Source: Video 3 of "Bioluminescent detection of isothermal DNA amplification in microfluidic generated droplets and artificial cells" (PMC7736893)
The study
The authors make aqueous microfluidic droplets containing reagents for isothermal DNA amplification (LAMP) and a bioluminescent reporter (BART), and image their light in real time. No cells are filmed. Pyrophosphate released by DNA synthesis is converted to ATP, which thermostable luciferase uses to emit light; the reagents also give a baseline glow without amplification.

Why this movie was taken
It examines droplets outside the tubing, parked off-chip in a dish in NOVEC 7500 oil with 2% PicoSurf surfactant under mineral oil. All carry artificial 35S promoter template (2.6 × 10^8 copies per droplet) and matching primers; no template-free control is described for this movie. Heating starts the reaction (apparently 52 °C here; the text is not explicit). Single panel: the grey image should be the illuminated picture taken before acquisition, so it does not update; blue marks detected photons. One frame per 10 s, 600 s in total. No scale bar or colour scale is given.

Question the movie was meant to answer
How does light output from the parked droplets behave over time during heating, and can signals from individual droplets be told apart?

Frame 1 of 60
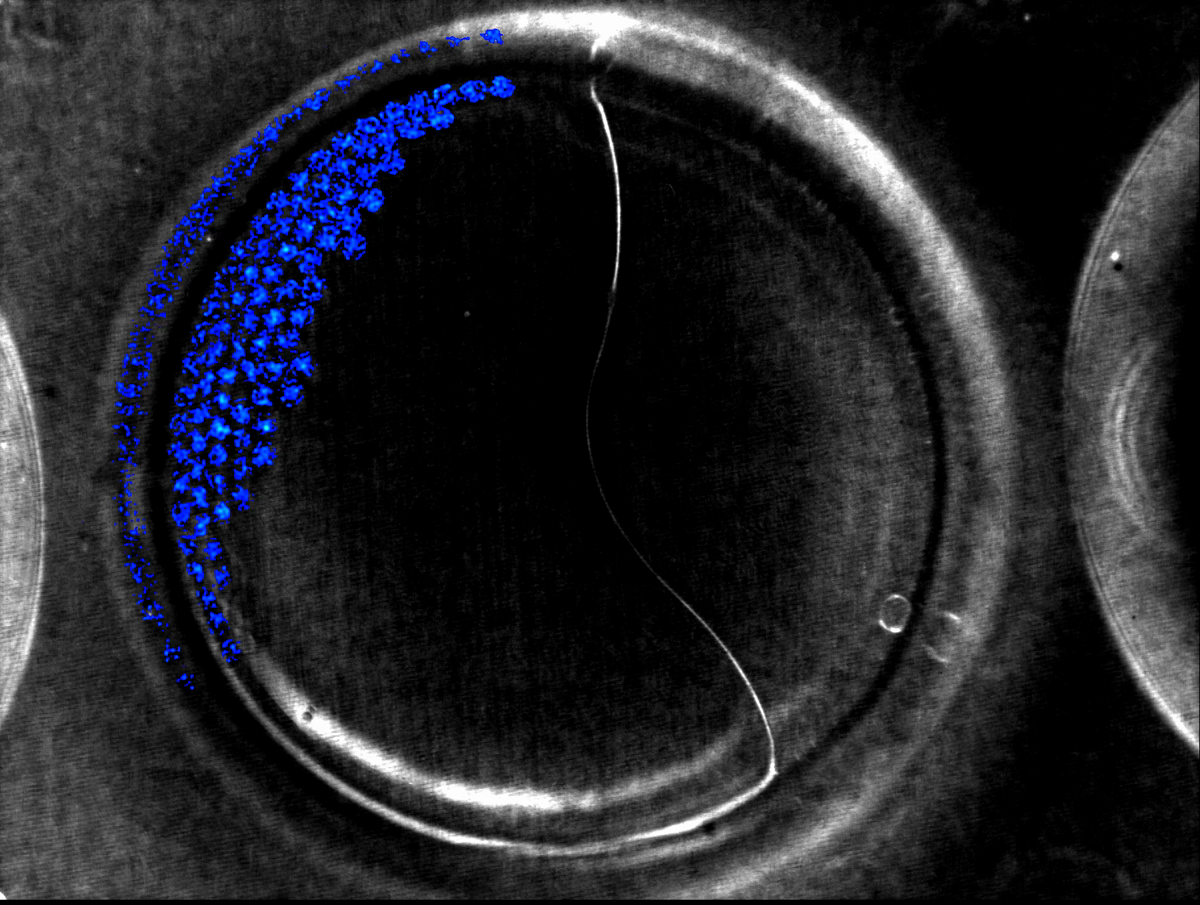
Each droplet is a sealed aqueous reactor in which a strand-displacing polymerase copies the 35S promoter template from its primers, releasing one pyrophosphate per nucleotide added. ATP sulfurylase joins that pyrophosphate to adenosine phosphosulfate to make ATP, which luciferase spends oxidising luciferin. Light therefore reports ATP supply and luciferase activity rather than DNA accumulated. In tube reactions a positive sample flashes and then falls below its starting glow, because once adenosine phosphosulfate runs out, free pyrophosphate inhibits luciferase; a template-free sample only decays slowly (PMC2994769). Surfactant at the oil interface should keep the droplets from merging, so each could report its own reaction.

The droplets, roughly 85 of them, have gathered as a crescent-shaped raft, several rows deep, against one side of the dish, and they already emit weakly. At the start this is most likely baseline glow, which in BART mixes comes mainly from luciferase using the dATP supplied for synthesis (PMC2994769), although with so much template early synthesis cannot be excluded. Many droplets in the lower raft stand out as separate spots with brighter centres, whereas emission runs together where they pack tightly higher up. Their patchy texture probably reflects low photon counts, and the fainter outer arc is probably the raft's reflection in the wall, not a second population.

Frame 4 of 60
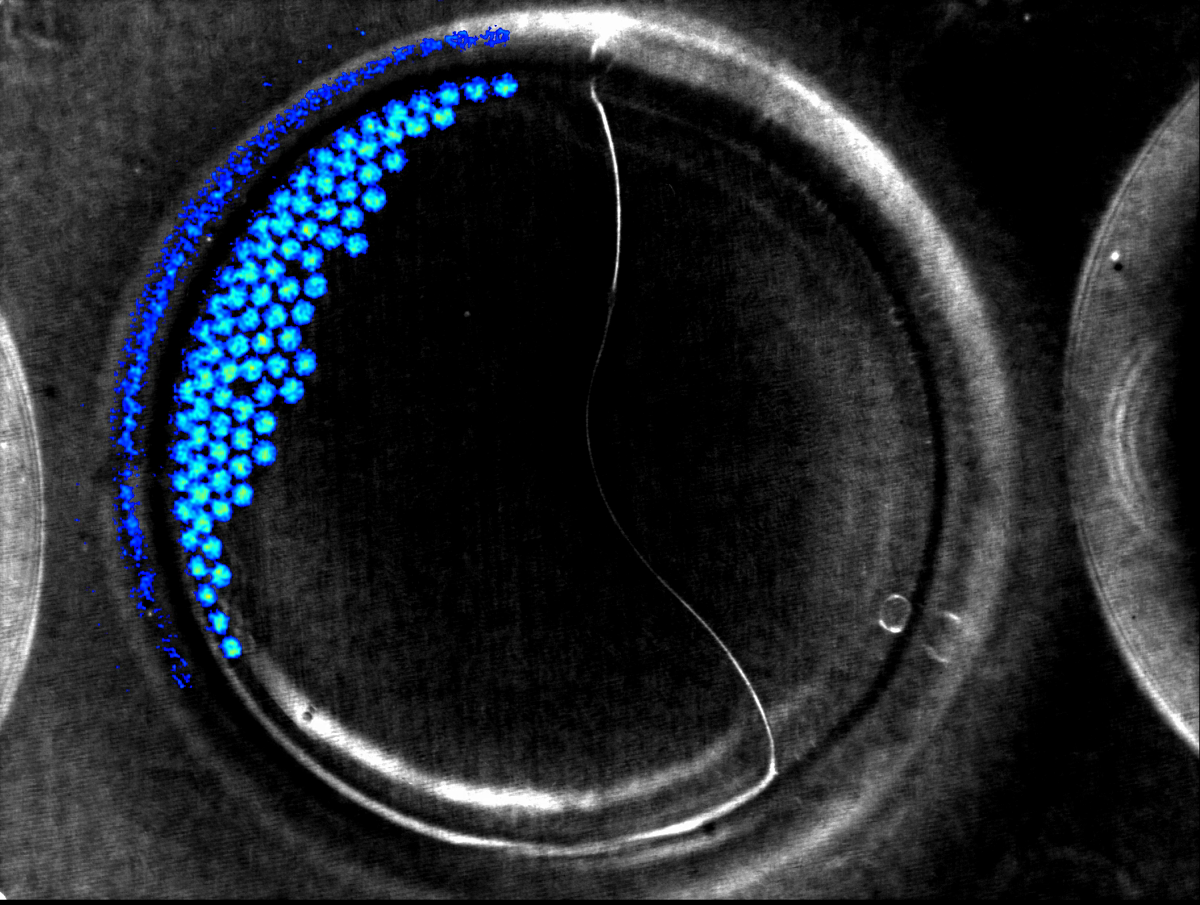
Every droplet's luciferase is now turning over faster. Over these 30 s the whole raft brightens step by step, with the largest jump in the last 10 s, and no droplet clearly leads or lags. Pyrophosphate from LAMP is probably already raising the ATP supply: with 2.6 × 10^8 template copies per droplet, few rounds of copying should be needed. The study's tubing droplets support this, since those with template brighten within the first minute or so, while those labelled template-free keep a low, nearly level glow. Warming of the enzymes may add to the rise, particularly this early, and the movie cannot separate the two. Tube reactions usually need ten minutes or more to peak, so the start is early for LAMP, though heating may have begun before the first frame.

With more photons, droplets in the upper raft also separate into discrete spots, so their earlier blurring came largely from weak signal. They hold their positions without visible merging. One dark site within the raft is either a packing gap or a non-emitting droplet. The outer arc brightens in parallel, supporting the reflection reading.

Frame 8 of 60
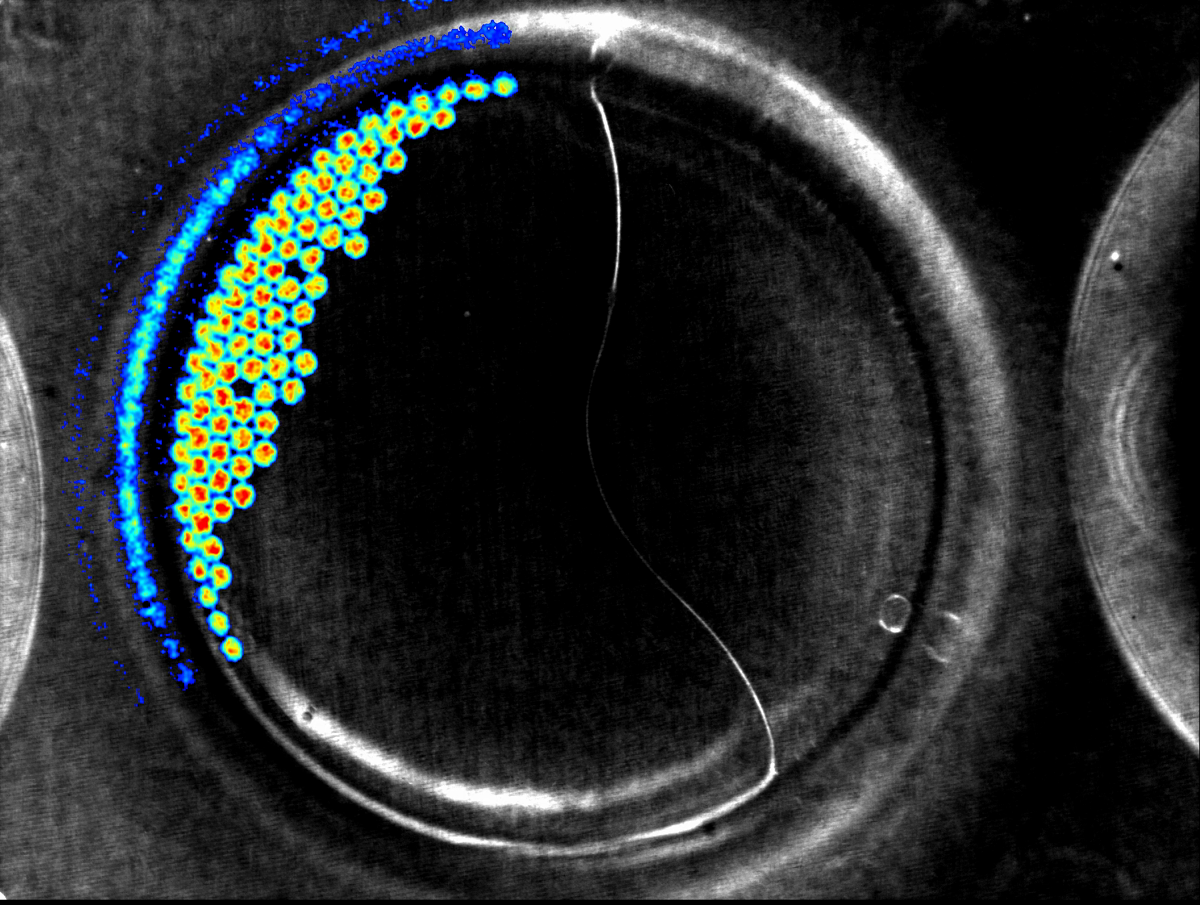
ATP supply in every droplet keeps growing over these 40 s, but the rise slows in the last 10–20 s. If LAMP is driving it, pyrophosphate is being converted to ATP about as fast as sulfurylase and the remaining adenosine phosphosulfate allow; luciferase may also be nearing saturation with ATP, as in tube tests (PMC2994769). The uncalibrated scale may compress the brightest steps too. A warming baseline alone is a weaker account, because the study's template-free tubing droplets show no such climb, although they were not filmed in a dish.

Output is no longer quite uniform: droplets in the interior of the lower-middle raft emit most strongly, while those in the single-file tips and the row against the wall are weaker. Along the inner edge only a short stretch of the middle raft lags noticeably. Slightly uneven heating, scattered light from neighbours or poorer light collection beside the wall are likelier causes than different template loads. Droplets stay put without visible merging, and most have distinct bright centres, so they can be told apart, though overlapping glow between neighbours may contaminate individual readings, especially in the rows nearest the wall.

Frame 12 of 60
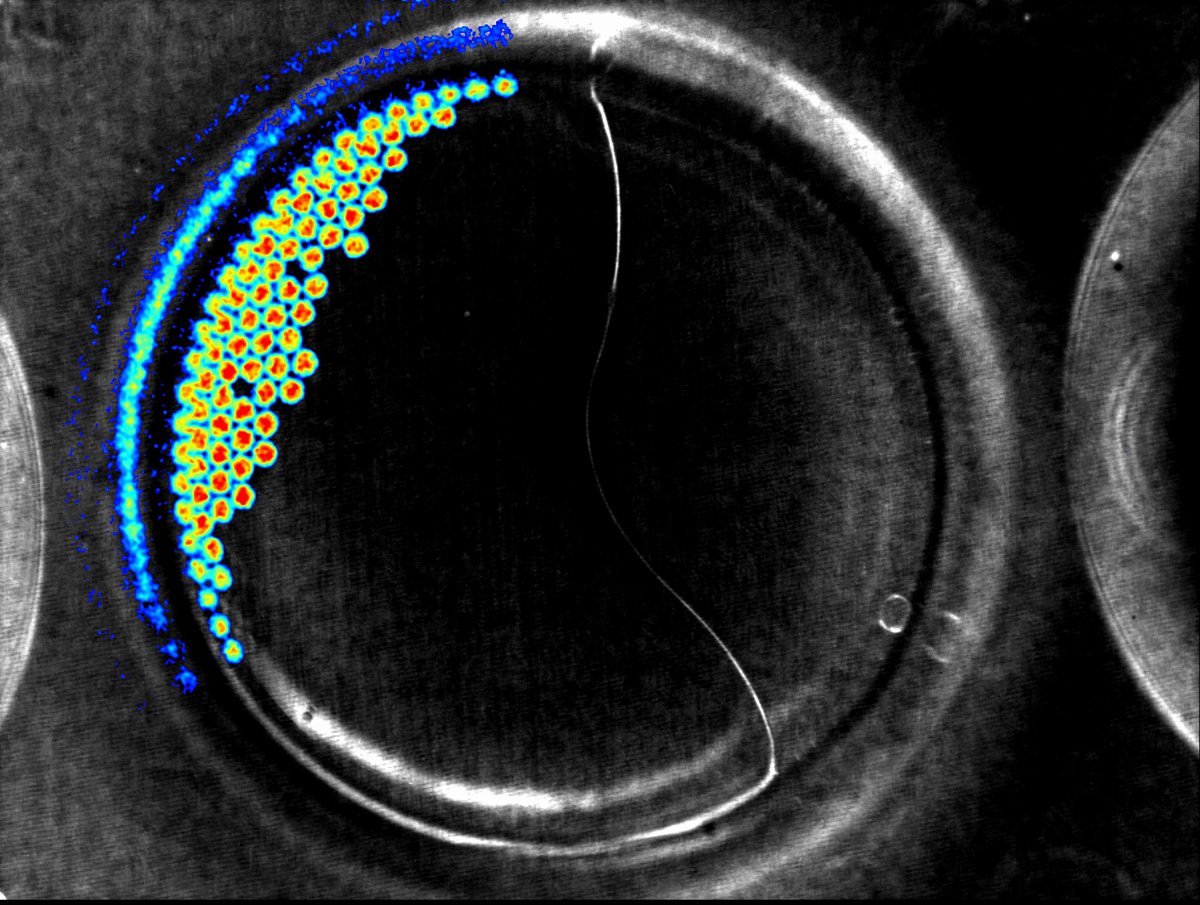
Light output crests: emission rises modestly, reaches its maximum at about 100 s and is marginally lower by 110 s. In a BART flash this is when new ATP from amplification no longer outpaces the accumulation of pyrophosphate that luciferase cannot tolerate (PMC2994769), and that is probably what is starting here. A saturating scale could hide the true height of the crest, and enzymes reaching working temperature could also end a rise. No second onset marks LAMP off from an earlier baseline phase; the whole climb looks like one event.

The droplets do not crest together. Those in the lower tip have already started to dim, after peaking at about 70 s, while the lagging inner-edge stretch and the upper raft have caught up with the lower-middle droplets. Scatter from neighbours alone would not explain this difference in timing, so faster reaction at the tip, perhaps because it is warmer, now seems somewhat likelier. Individual droplets remain separable, with only slight drift in the lower tip and no visible merging. The raft contains two persistent dark sites, not one; both could be packing vacancies.

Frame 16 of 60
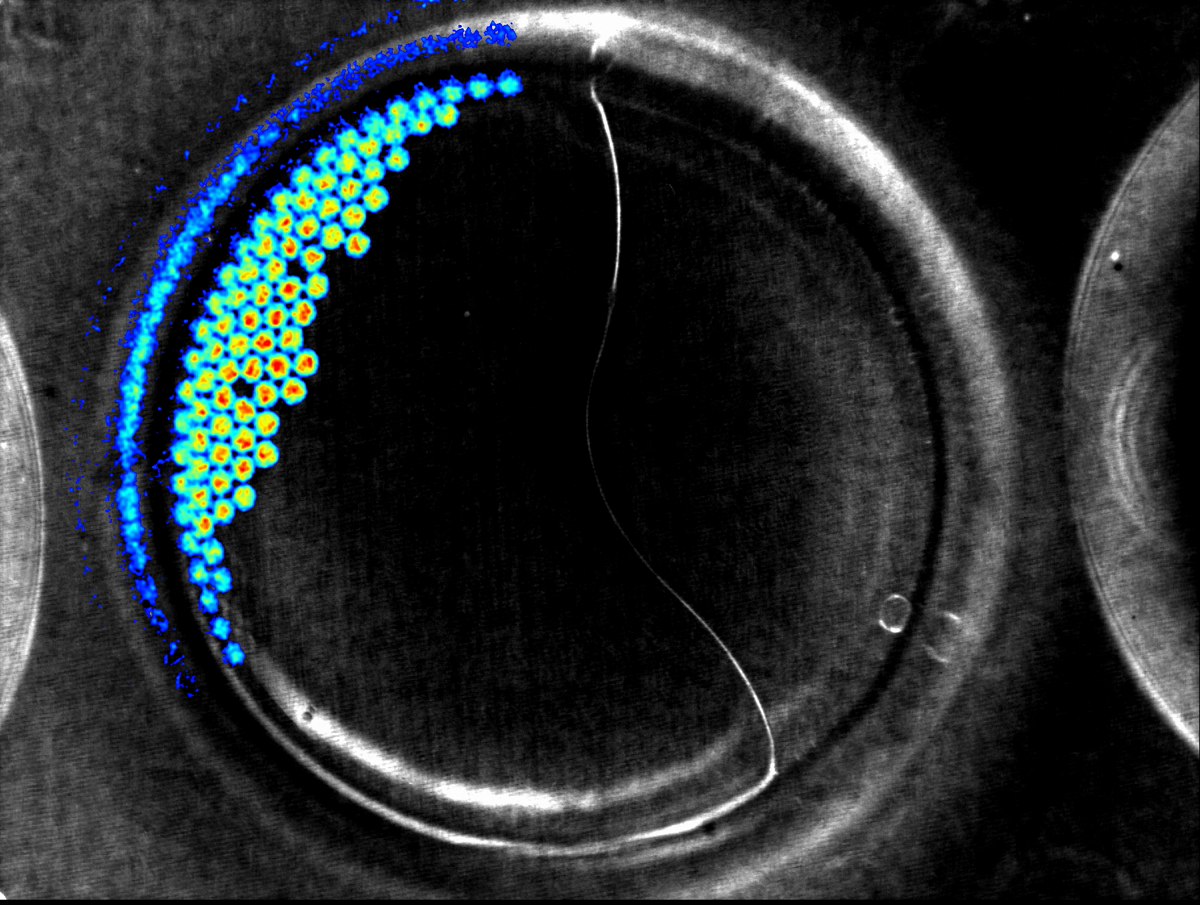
Luciferase output has passed its maximum and is now falling across the raft. Emission changes little at first, then declines stepwise over about the last 30 s. The likeliest reading is the switch-off of a positive BART reaction: amplification has used up adenosine phosphosulfate, so further pyrophosphate stays free and inhibits luciferase (PMC2994769). The study's template-loaded tubing droplets crest at about 130 s and then fall as a group, so a peak this early is normal for this set-up. Heat inactivation of luciferase could contribute, but template-free tubing droplets keep glowing.

The fall is not simultaneous: droplets in the tips, upper raft and wall-side rows dim most, while many in the middle raft and along its inner edge stay brightest. Most of these brightest droplets did not brighten appreciably later than the rest, so a simple delay does not explain the order; the pulse is ending sooner at the tips and wall. Faster amplification there, through warmth from the dish edge, would spend the adenosine phosphosulfate earlier, but this is a guess, and weaker light collection near the wall may exaggerate it. Droplets remain separate and traceable, with only slight drift.

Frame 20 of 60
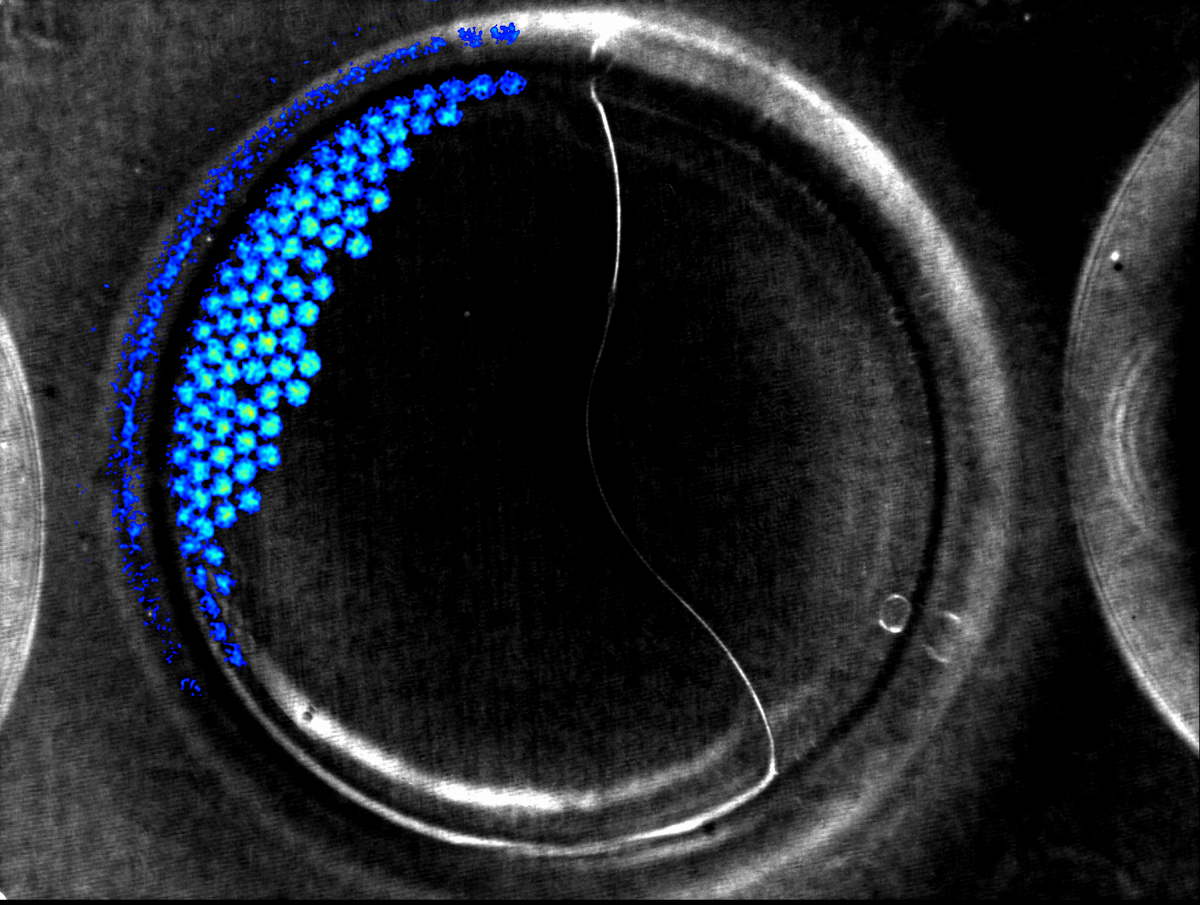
Luciferase output keeps falling in every droplet, by similar steps every 10 s. By about 190 s the brightest droplets show only mid-scale centres, and the reflected arc has faded in parallel. Free pyrophosphate is probably still accumulating as the polymerase continues, tightening its inhibition of luciferase while ATP is spent. On this view the dimming is a product of amplification, so the fact that no droplet brightens against the trend does not mean that DNA synthesis is absent. Partial heat inactivation of luciferase would look much the same within this movie.

The order of dimming persists: tips and wall-side rows are weakest, middle and inner-edge droplets strongest. At half of each droplet's own maximum, the lower tip has run about 40 s ahead of the middle raft, although both had brightened within about 5 s of each other. Inner-edge droplets have fewer neighbours, so scattered light cannot explain how long they stay bright. Droplets stay unmerged with only slight drift. Weaker overlapping glow leaves clearer gaps between many of them, though the wall-side rows still blur together.

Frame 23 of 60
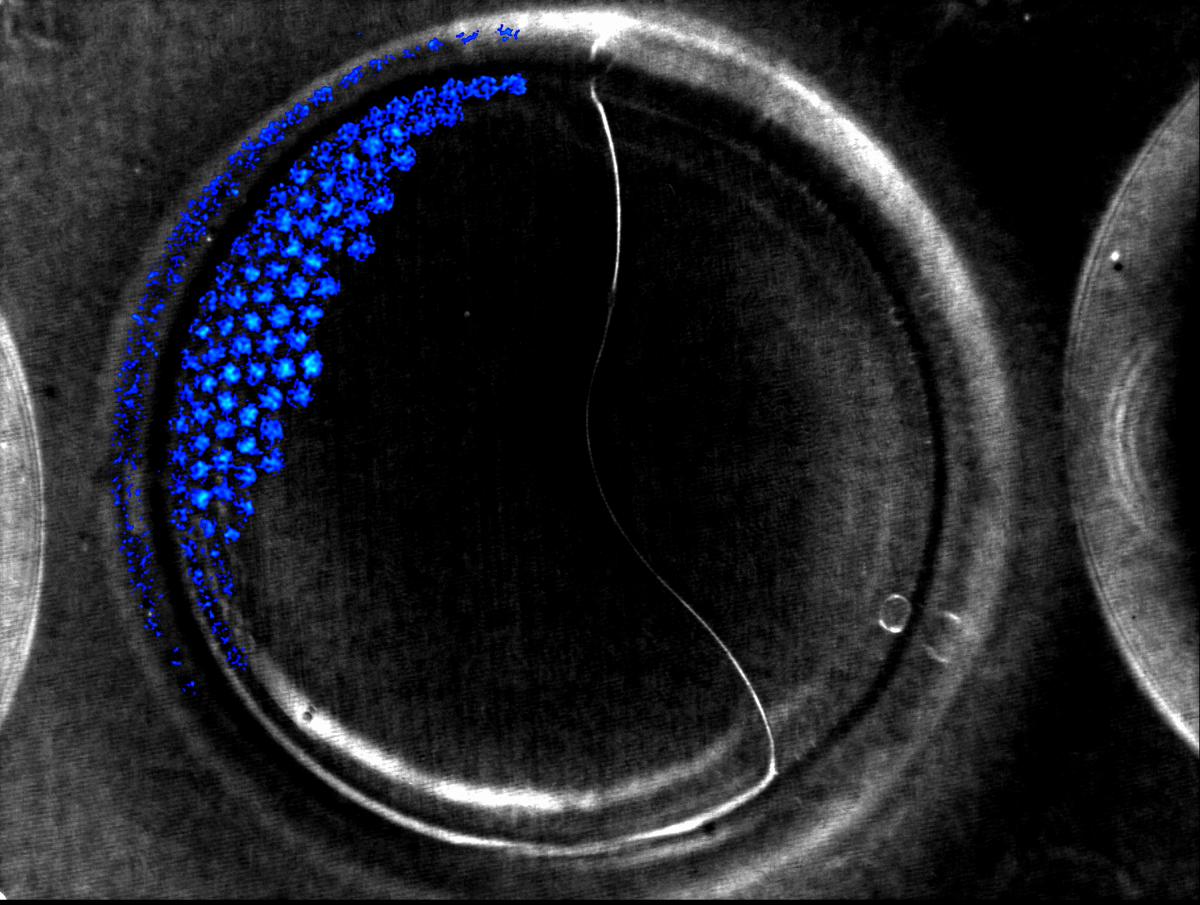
Luciferase output keeps falling throughout the raft, without any pause, so by about 220 s most droplets give only low-end signal, close to the glow with which they began. Inhibition by unconverted pyrophosphate is probably overriding whatever ATP remains; thermal weakening of luciferase remains an alternative. A flash that returns to its starting level this fast, within about two minutes of the maximum, resembles the abrupt switch-off of positive BART reactions more than the slow decay of negative ones.

The lower tip is now so dim that its droplets break into scattered specks, and the wall-side rows are patchy too. Droplets in the middle and along its inner edge still hold compact centres, and one inner-edge droplet remains among the brightest, so the spatial order of decline persists. Less spillover leaves the brighter droplets well isolated, but weak ones are now limited by photon counts rather than overlap. Their broken outlines do not show rupture or merging. The raft largely keeps its arrangement while its inner edge creeps away from the wall and the lower tip slides along it, each by less than half a droplet width.

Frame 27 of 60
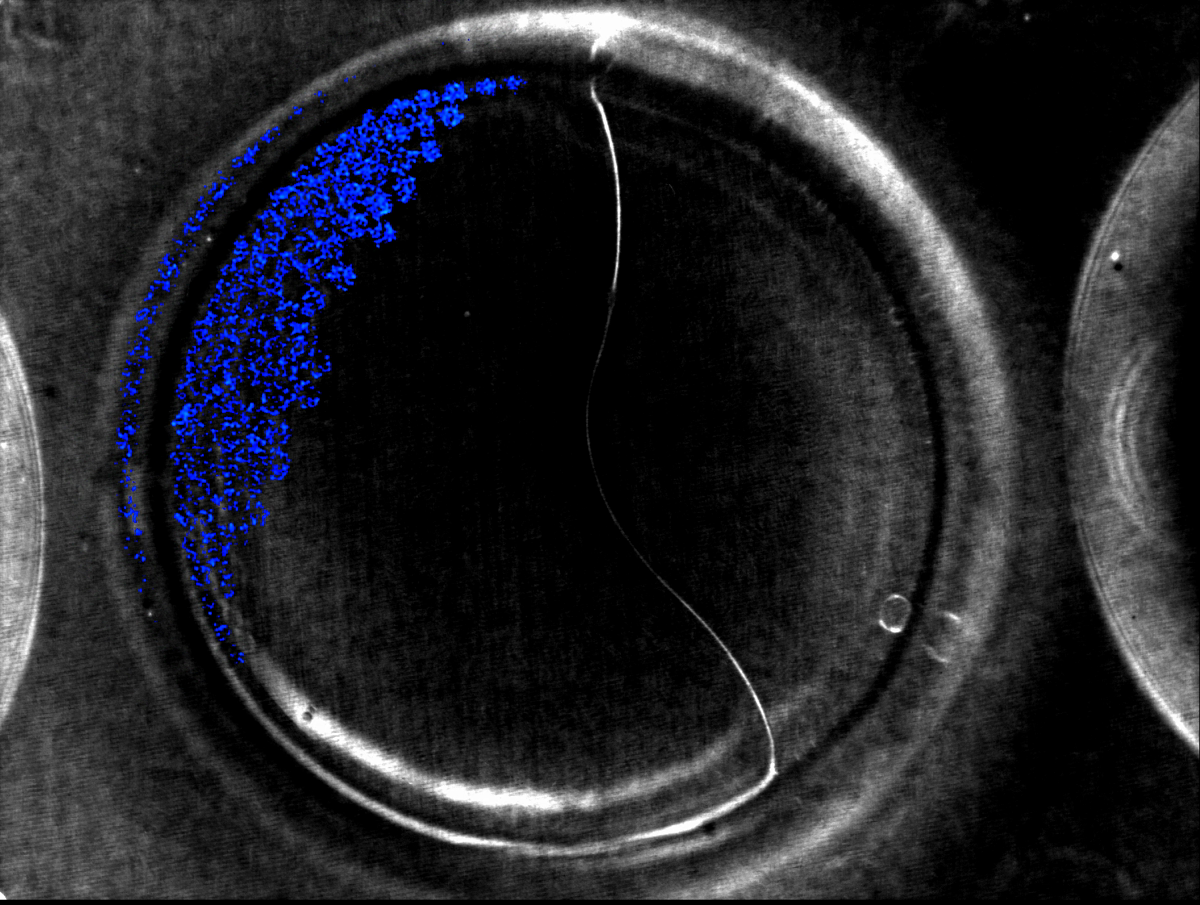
Luciferase output in the droplets drops steeply for about 20 s, passes below the glow seen at the first frame at about 240 s, then nearly flattens close to the display limit. Falling below the starting baseline points to active suppression of luciferase: in tube reactions, free pyrophosphate after amplification pushes light under the level that dATP alone supports, whereas negative reactions stay brighter than positives (PMC2994769). The droplets have therefore probably completed their amplification burst. Heat inactivation could also take light below baseline, and a display threshold exaggerates the loss.

The middle droplets, brightest until now, lose their compact centres and dissolve into specks, while droplets in the upper raft and its inner edge keep denser clusters. The spatial order thus reverses at the upper end, which dimmed earlier and now holds a slightly higher residual output. The difference is small and close to flicker. Individual droplets can no longer be resolved across most of the raft, because photons are too few rather than because they merge. Since the start of the decline the inner edge has crept roughly half a droplet width away from the wall.

